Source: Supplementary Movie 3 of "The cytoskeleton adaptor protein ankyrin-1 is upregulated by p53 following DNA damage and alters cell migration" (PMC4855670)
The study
The authors examine ankyrin-1 in cultured human cells exposed to DNA-damaging agents. In the motility experiments, MCF10A cells (non-tumorigenic human breast epithelial line) received control or ANK1 siRNA, then the next day DMSO (vehicle) or 25 µM etoposide (topoisomerase II inhibitor, causes DNA double-strand breaks) for 24 h.

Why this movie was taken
It is one of four movies of the scratch assay. A confluent layer was scratched with a 10 µl pipette tip and filmed by phase contrast (×5 stated), one image every 10 min for 48 h. Single greyscale panel, no fluorescent marker, no printed clock, label or scale bar. The caption does not give the condition; it is probably control siRNA plus etoposide, judged from the likely order of the four movies and the frames, but this is unsure. The file has 981 frames, only about 290 distinct, so many are repeats.

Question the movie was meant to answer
How do the cells at the scratch edges behave, and does the width of the gap change over 48 h in this condition?

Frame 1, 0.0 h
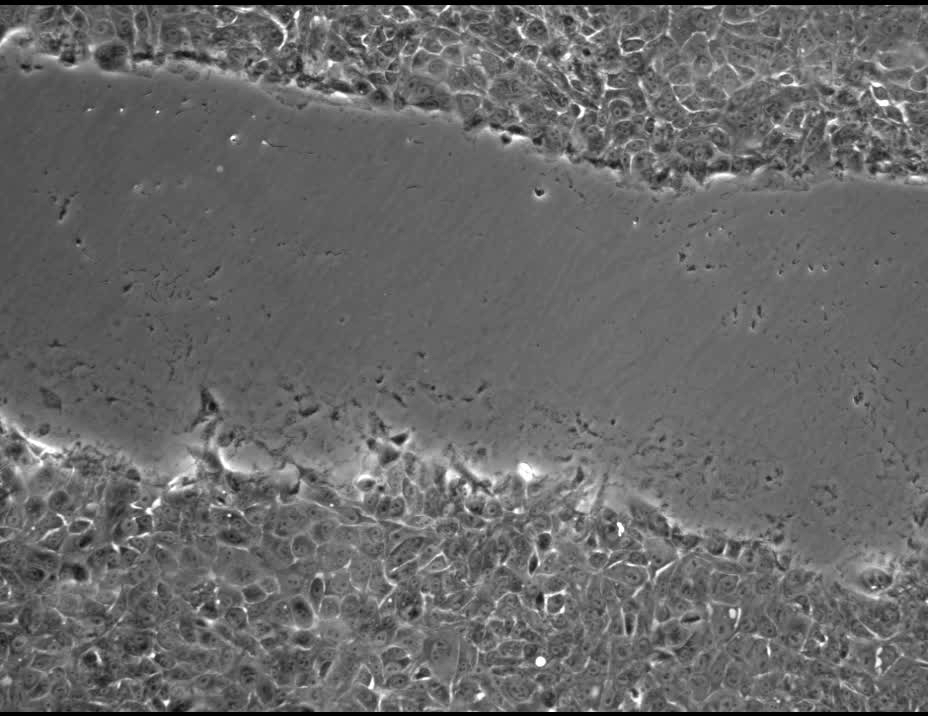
MCF10A breast epithelial cells form a cohesive sheet, each cell held to its neighbours by E-cadherin junctions and to the dish by integrin adhesions. In other epithelial wounds, loss of neighbours frees the edge cells to extend Rac- and Arp2/3-driven lamellipodia, grip the substrate and pull on followers through their junctions, so that the sheet advances collectively, with some help from division. The assay asks whether cells probably carrying etoposide-induced double-strand breaks, with ankyrin-1 probably intact, can still do this. Such breaks normally activate ATM and p53, which should restrain division, so any closure would have to rely mainly on crawling and spreading.

At this moment the wound is fresh and migration has not visibly begun. Both sheets are packed with polygonal cells, many with visible nuclei and bright phase boundaries, and a wide strip between them lacks intact cells. Small dark remnants, probably torn membrane and adhesion or matrix residue, litter the strip, most densely beside the lower sheet. That margin is ragged, with a few angular cells or fragments partly detached from it; the upper margin is cleaner, and neither shows a broad row of lamellipodia. A few bright, rounded cells may be dying, dividing or loosened by the scratch; one frame cannot tell which, nor reveal DNA damage.

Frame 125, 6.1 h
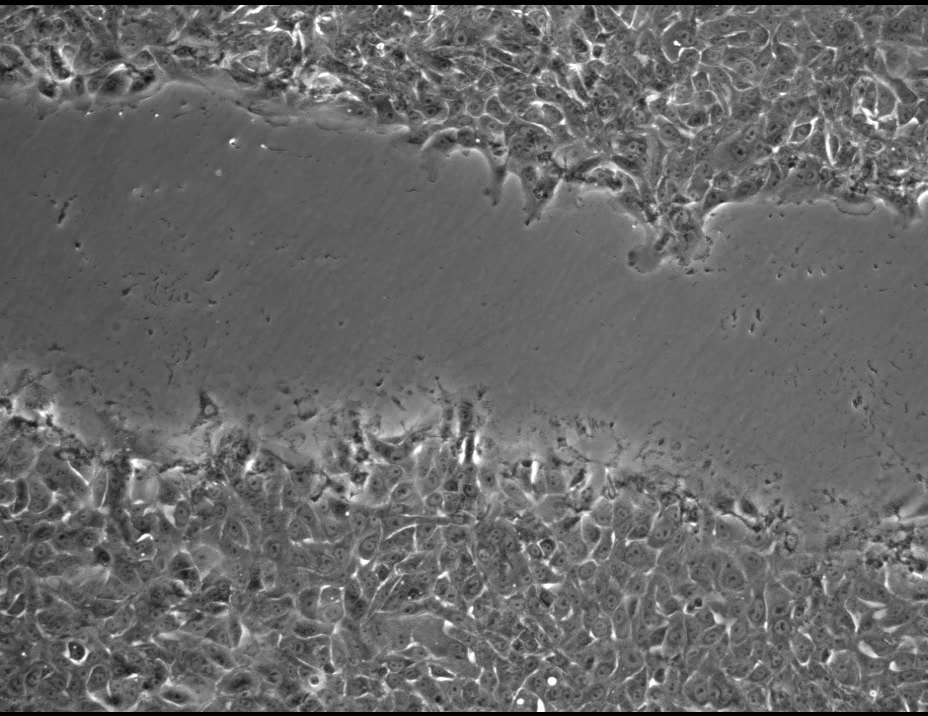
Both sheets have begun to close the wound by collective crawling, though slowly and unevenly. Remnants stuck to the dish stay put, so they serve as landmarks: the margins have really advanced, and the gap is narrower but still wide open. For the first two hours the edges mostly reorganise; from about 3 to 4 h the upper margin becomes scalloped, then sends out pointed cells and a cluster that leads its neighbours. Concave arcs between these points suggest edge tension, probably actomyosin, held by adhesions at the tips.

Lower-edge cells spread thin lamellae over the residue, and a small group pushes ahead. The sheets remain largely continuous behind both fronts, consistent with intact junctions, and some cells behind the lower edge look broader and flatter. No wave of division is evident, so crawling and spreading probably account for most of the advance. The triangular body beyond the lower edge has not moved, so it is more likely a fragment or dead cell than a migrating one.

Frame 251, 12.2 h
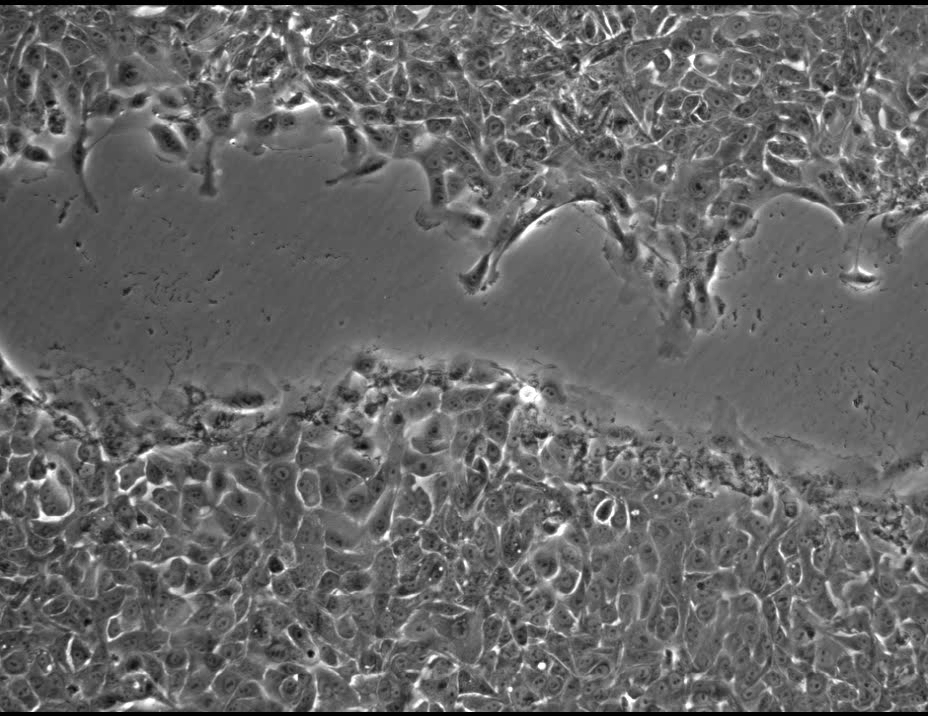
The sheets are now closing by two different modes of collective migration. The upper sheet advances as fingers: the leading cluster pushes well into the gap with followers streaming behind it, and an elongated leader beside it drags out a stretched strand. Between them the edge cells lie along a deep, smooth arc that barely moves forward, strengthening the case for a contractile edge anchored at the tips; in other epithelia, concave edges favour such purse-string movement and convex ones crawling (PMC12527913). The once-smooth part of this margin sprouts leaders only from about 9 h. One cell is now joined to the sheet by little more than a thin tether, so cohesion is locally strained.

The lower sheet moves as a broader front over the residue. Its early leading pair stops leading, bending sideways by 9–10 h as neighbours catch up. A cell there then rounds up, by about 11.4 h, perhaps dividing, dying or detaching. The triangular body is still in its original place although the front has now reached its surroundings, which further favours a fragment or dead cell.

The gap is narrower but open throughout. If etoposide was given, the damage has not prevented polarised crawling.

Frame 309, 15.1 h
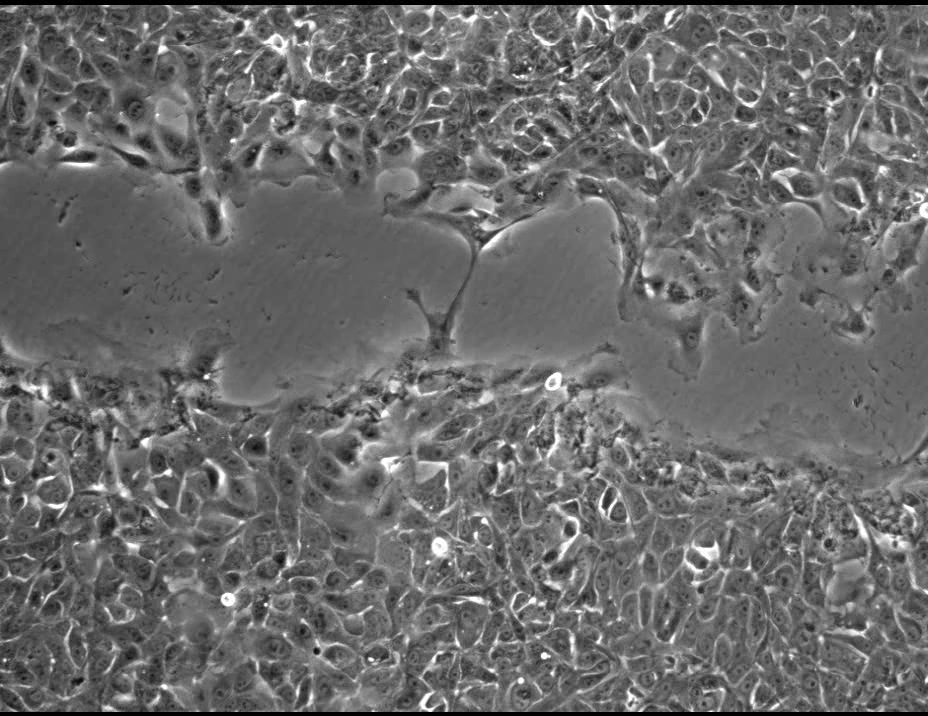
The two sheets make their first apparent contact here, through a single leader rather than a broad front. The elongated cell from the upper margin crawls toward the opposite sheet, paying out a thin, taut strand behind it, and meets the lower front at about 14.2 h. By 15.1 h its body overlaps the residue there while the strand still joins the upper sheet. The bridge is probably under actomyosin tension. The arc beside it has become more angular yet has barely advanced, so its cells seem held back. Phase contrast cannot show whether cadherin junctions have formed.

Elsewhere on the upper margin, one pointed leader is reabsorbed and the large cluster spreads sideways; the tethered cell regains close followers. Protrusion is therefore often transient. The lower edge advances patchily, and one broad lamella withdraws.

Its rounded cell has now stayed round for nearly 4 h, too long for typical mitosis, so death or detachment is likelier. Two cells inside the lower sheet also turn bright and compact by 14.6 h, perhaps being extruded or dividing. The rest of the gap remains open.

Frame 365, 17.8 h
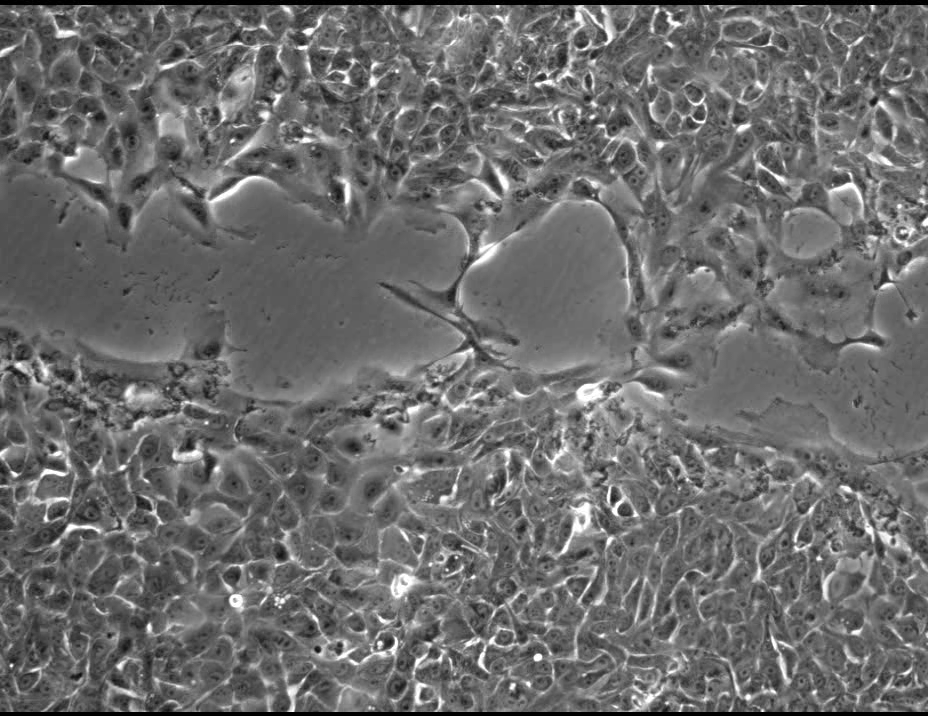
The opposing sheets now make a second apparent contact, so closure is shifting from two facing fronts toward bridges that divide the gap into pockets. The large upper cluster reaches the lower front at about 16 to 16.5 h, where a lower-edge cell stretches toward it. Together with the first bridge, which persists and looks thicker, it encloses a cell-free area. That area's smooth, curved margins suggest tension, perhaps from actomyosin cables, but it has hardly shrunk. Beside the first bridge, a long thin process grows back into open space, so contact has not stopped all protrusion there.

Leadership still turns over: the formerly tethered leader swings parallel to the margin by 16 h, shortens and appears reabsorbed by 17.4 h, while a neighbour extends a new lamella. The right-hand cluster stretches around small openings, a sign that spreading outpaces cell supply.

In the lower sheet, a cell just behind the front brightens at 15.7 h, splits into two bodies by 15.9 h and flattens as two adjoining cells by 16.3 h, a clear division, so any arrest is incomplete. The rounded lower-edge cell instead stays bright and becomes irregular, favouring death. Of the compact cells, one vanishes by 15.3 h, probably detached.

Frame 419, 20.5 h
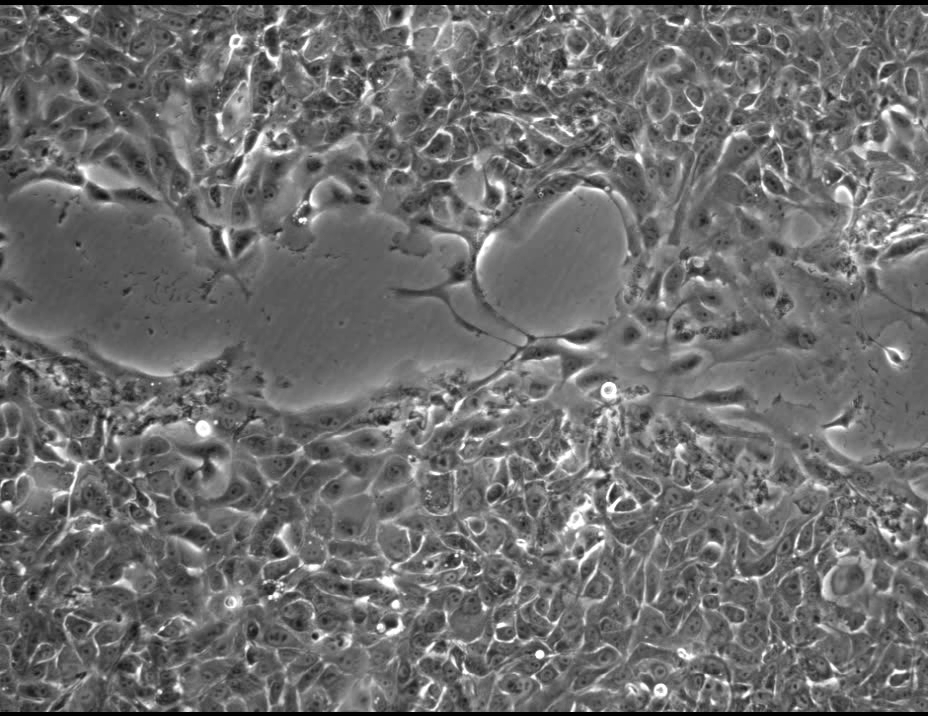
The second bridge is maturing into a broad cellular connection, making it the main site of closure. Cells from the large upper cluster crowd into it, while elongated cells and thin lamellae cover much of the ground toward the lower front. The small openings in that cluster shrink, so cell supply and spreading are catching up with the earlier stretching. The pocket between the bridges now shrinks modestly, mainly at its lower side, where cells crawl in from the second bridge; edge contraction may contribute.

The first bridge stays thin. One of its cells pulls into open space by 19.2 h, trailing a tether, then rejoins the upper strand by 20.5 h, so its attachments are being remodelled. The formerly tethered leader, now joined by a neighbour, heads a two-cell tip with followers behind. A lower-edge lamella opposite collapses by 19.2 h.

The persistently rounded lower-edge cell becomes smaller, further favouring death. Another cell, well away from it along the lower edge, contracts into an irregular, lobed body and is compact and round by 18.4 h, then stays so without visible daughters, which also suggests death.

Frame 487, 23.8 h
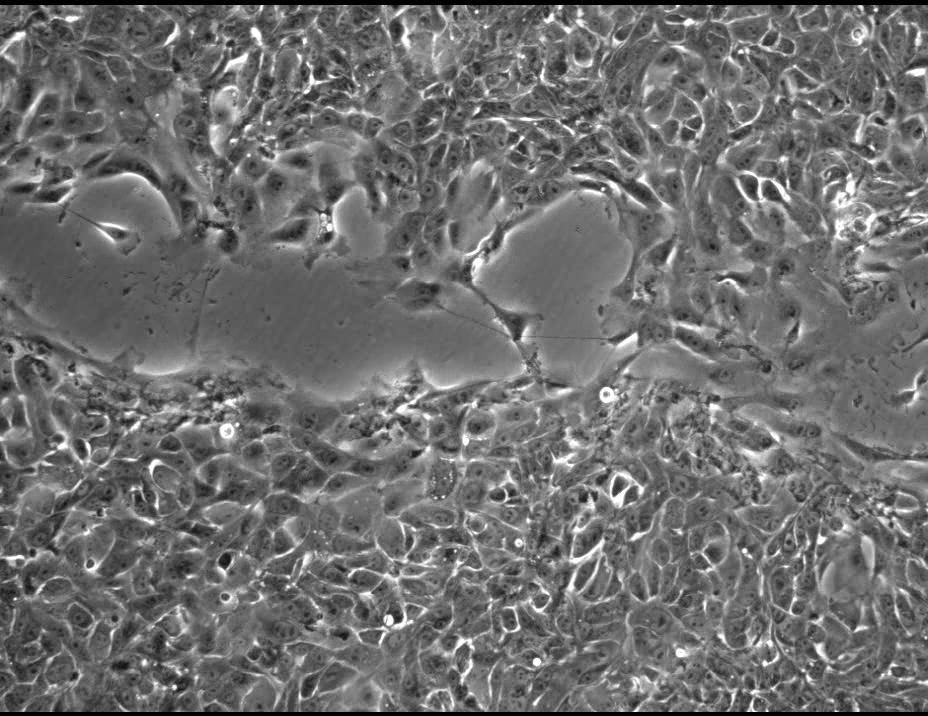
The sheets keep filling the gap, but closure proves reversible. Between the two bridges, cells that had crawled across the lower side of the pocket pull back toward the second bridge, leaving a thin tether, so the pocket re-enlarges downward by 23.8 h. This reverses its earlier shrinkage and suggests that contractile tension has overcome weak adhesions there. The first bridge persists, with a cell body now partway along it. The second bridge stays broad, and its cells spread further into the right-hand gap.

The two-cell tip extends a long process from about 22.1 h, which nears the lower front but thins while its cell bodies stay behind, so it carries no advance. Between this tip and the first bridge the upper margin moves forward. Farther left, a cell peels off the arc and crawls out behind a lamella, still tethered.

A tip cell rounds at 21.0 h and has flattened by 21.6 h, and a bright round pair beside the arc flattens after 22.7 h: the pair is probably a division, suggesting any arrest is incomplete. The two persistently rounded lower-edge cells still show no daughters.

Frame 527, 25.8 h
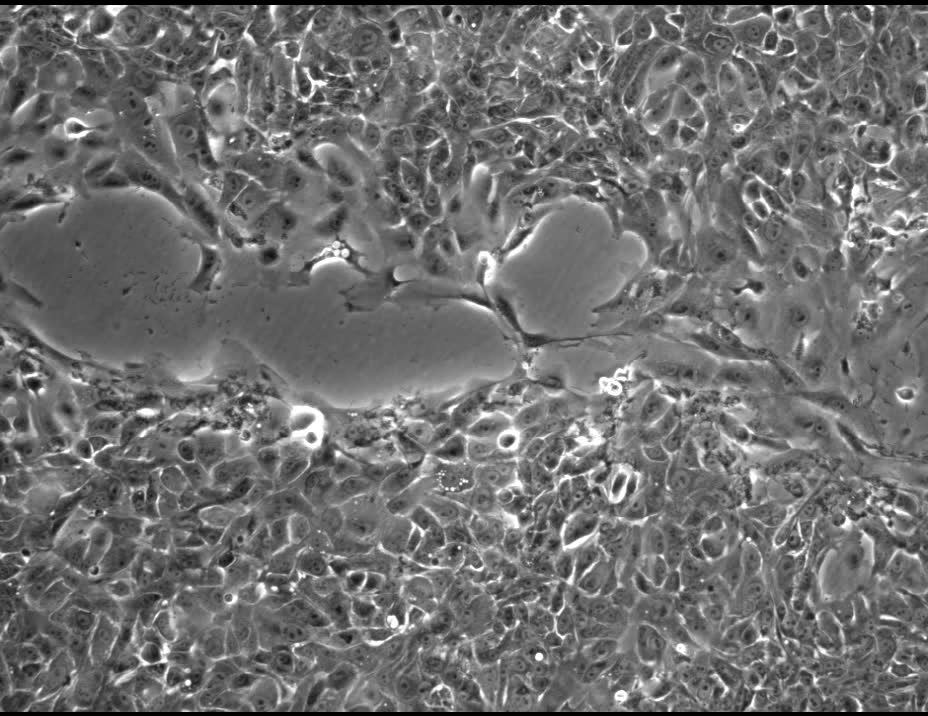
The bridges now gain cells, and the 23.8 h reversal is largely undone. The first bridge's cell rounds at 24.4 to 24.8 h and flattens by 25.1 h. That timing fits mitosis, but a neighbour crawls down the strand meanwhile, so two daughters cannot be distinguished. With both on the strand the bridge thickens, yet stays a cord, probably under tension.

The tether crossing the pocket thickens into a cellular strand, so even a thin link can guide recolonisation. Thin lamellae appear to cover the ground beneath it, confining the pocket to a smaller area above, though its upper-right rim bulges outward.

The cell that left the arc rounds at 24.1 h, loses its tether and rejoins the arc's opposite end by about 25 h. Beyond it, the upper front and a new lower lamella narrow the gap to a neck.

In the lower sheet, a cell is round at 24.6 h, a pair by 24.8 h and flat by 25.1 h, so it probably divided. The long-rounded cell beside the second bridge is joined by a second round body by 25.1 h, then lies in an irregular cluster, favouring fragmentation or clumping of dying cells. The other long-rounded cell has collapsed to a small dark remnant by 25.8 h, as expected of a dying cell.

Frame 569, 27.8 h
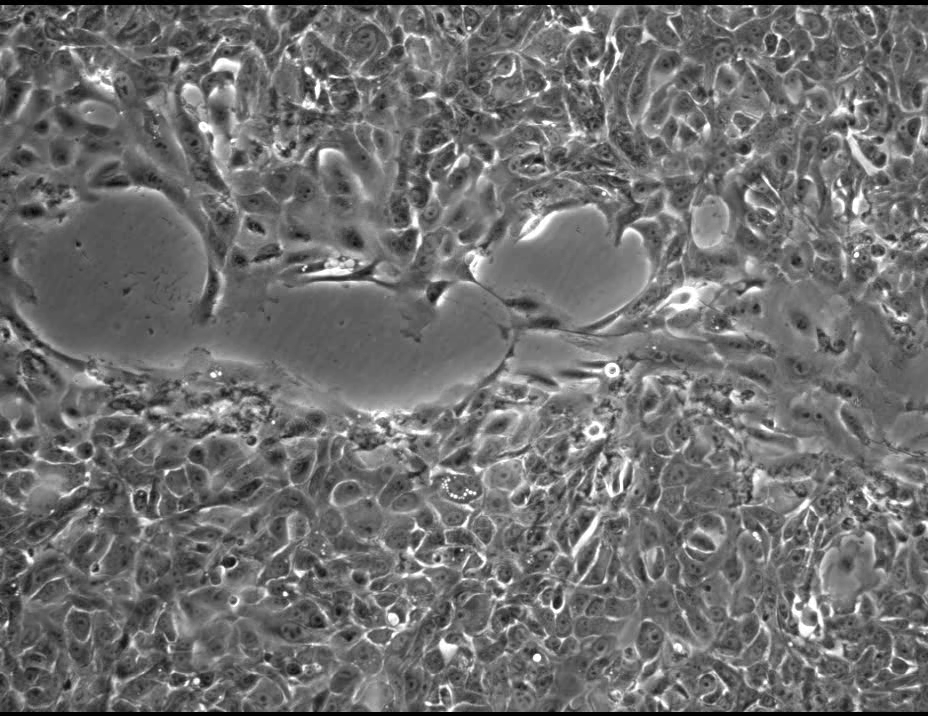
The sheets are now breaking the remaining gap into rounded pockets, and lamellae fill in between them. At the neck, the tip beside the large arc lengthens downward while the lower lamella broadens, leaving at most a narrow passage. Cells also enter the arc pocket from its far side. Its smooth outline fits a tense edge, probably actomyosin, though crawling clearly contributes.

Along the central pocket, an elongated cell first traps a small opening, which is largely filled by 27.5 h. A cell at the first bridge's upper end then drives a new lamella into open space. The bridge's cell bodies move toward its lower end, leaving its upper part thin again, so the recent thickening was temporary. The pocket beyond shrinks only modestly, and an oval, apparently cell-free opening develops in the sheet nearby by 26.8 h, perhaps from local stretching.

One lower-edge cell, newly rounded rather than one of the long-rounded cells, is fully round at 26.1 to 26.4 h, looks two-lobed at 27.1 h and flattens by 27.8 h, possibly dividing. The long-rounded cell beside the second bridge stays small and round, so death remains the likelier fate for it.

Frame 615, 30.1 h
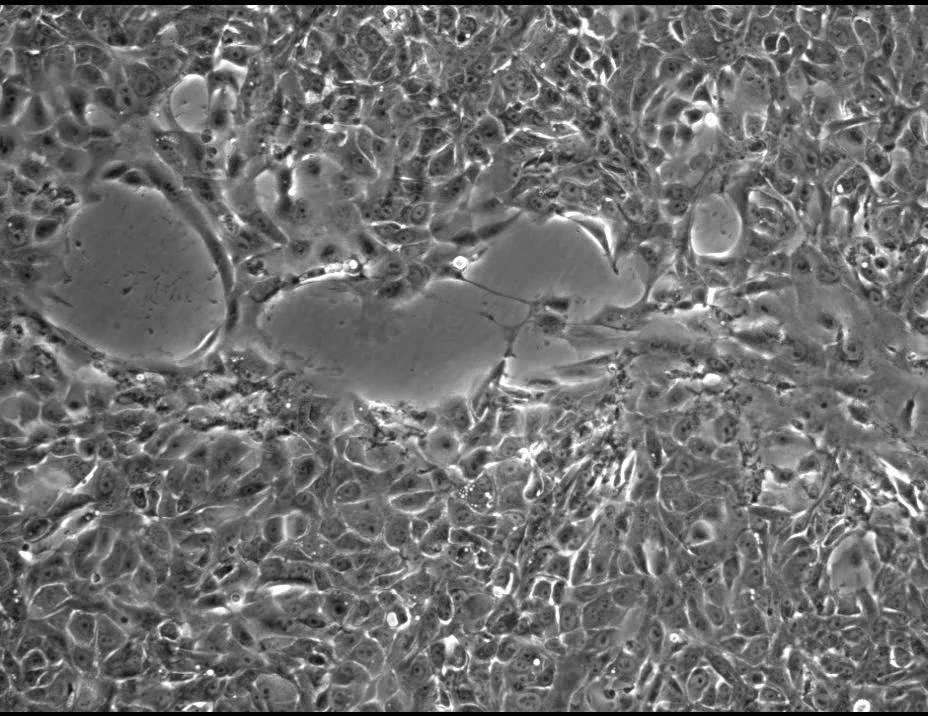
The sheets now seal the neck, cutting the arc pocket off from the central gap. The upper tip and lower lamella merge at about 28.6 to 28.9 h, and the join then broadens as lamellae spread into the central gap. Elongated cells wrap the pocket's rim, which suggests a tense edge. Yet its far side advances while this rim bows outward, so the pocket shifts more than it shrinks.

Beyond the second bridge, broad flat cells have spread over nearly all of the remaining ground, leaving only a last strip, so that arm of the wound is almost closed by crawling.

Tension still opposes closure. The first bridge thins to branching tethers, and the thin lamella below it seems to withdraw from about 28.6 h, exposing substrate. The oval opening in the upper sheet enlarges, and another grows near the arc, probably where stretched cells pull apart.

Several cells round briefly. One in the upper sheet is round at 29.4 h, two-lobed by 29.8 h and flattened by 30.1 h, so it probably divided. This strengthens the case that any arrest is incomplete, though divisions remain too scattered to explain closure.

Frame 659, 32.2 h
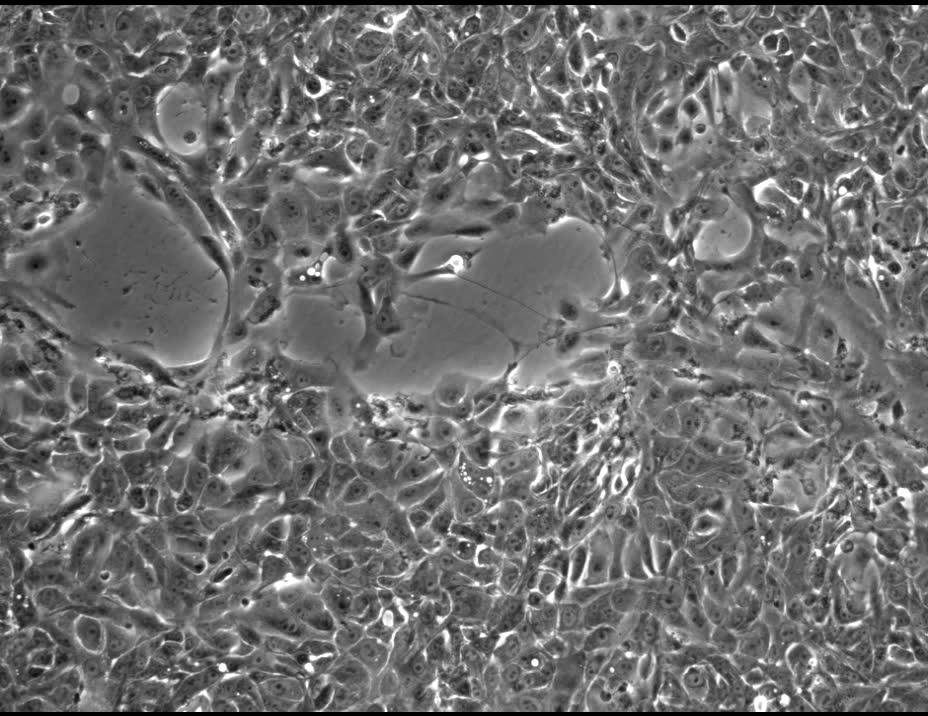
The upper sheet now throws a third bridge across the central gap, splitting it into a small pocket next to the neck and a larger one around the first bridge. A lamella leaves the upper margin by 30.4 h and crosses most of the gap by about 31.2 h. Dark cell bodies then follow, so protrusion leads and cell supply lags, as at the second bridge. Lamellae also narrow the smaller pocket from the neck.

Beside this bridge the upper margin peels back, leaving a bright round cell on a strand with open ground behind it. The first bridge persists only as long tethers. At the large pocket's far end, a spindle cell swings against the rim and the notch behind it closes.

The arc pocket becomes more angular as cells press in from its far side, while its rim thins to a cord, probably under tension. A lamella begins to refill the oval opening near the second bridge, but the one near the arc enlarges.

Within the second bridge, a cell rounds by 30.4 h, elongates and flattens by 31.5 h, probably dividing.

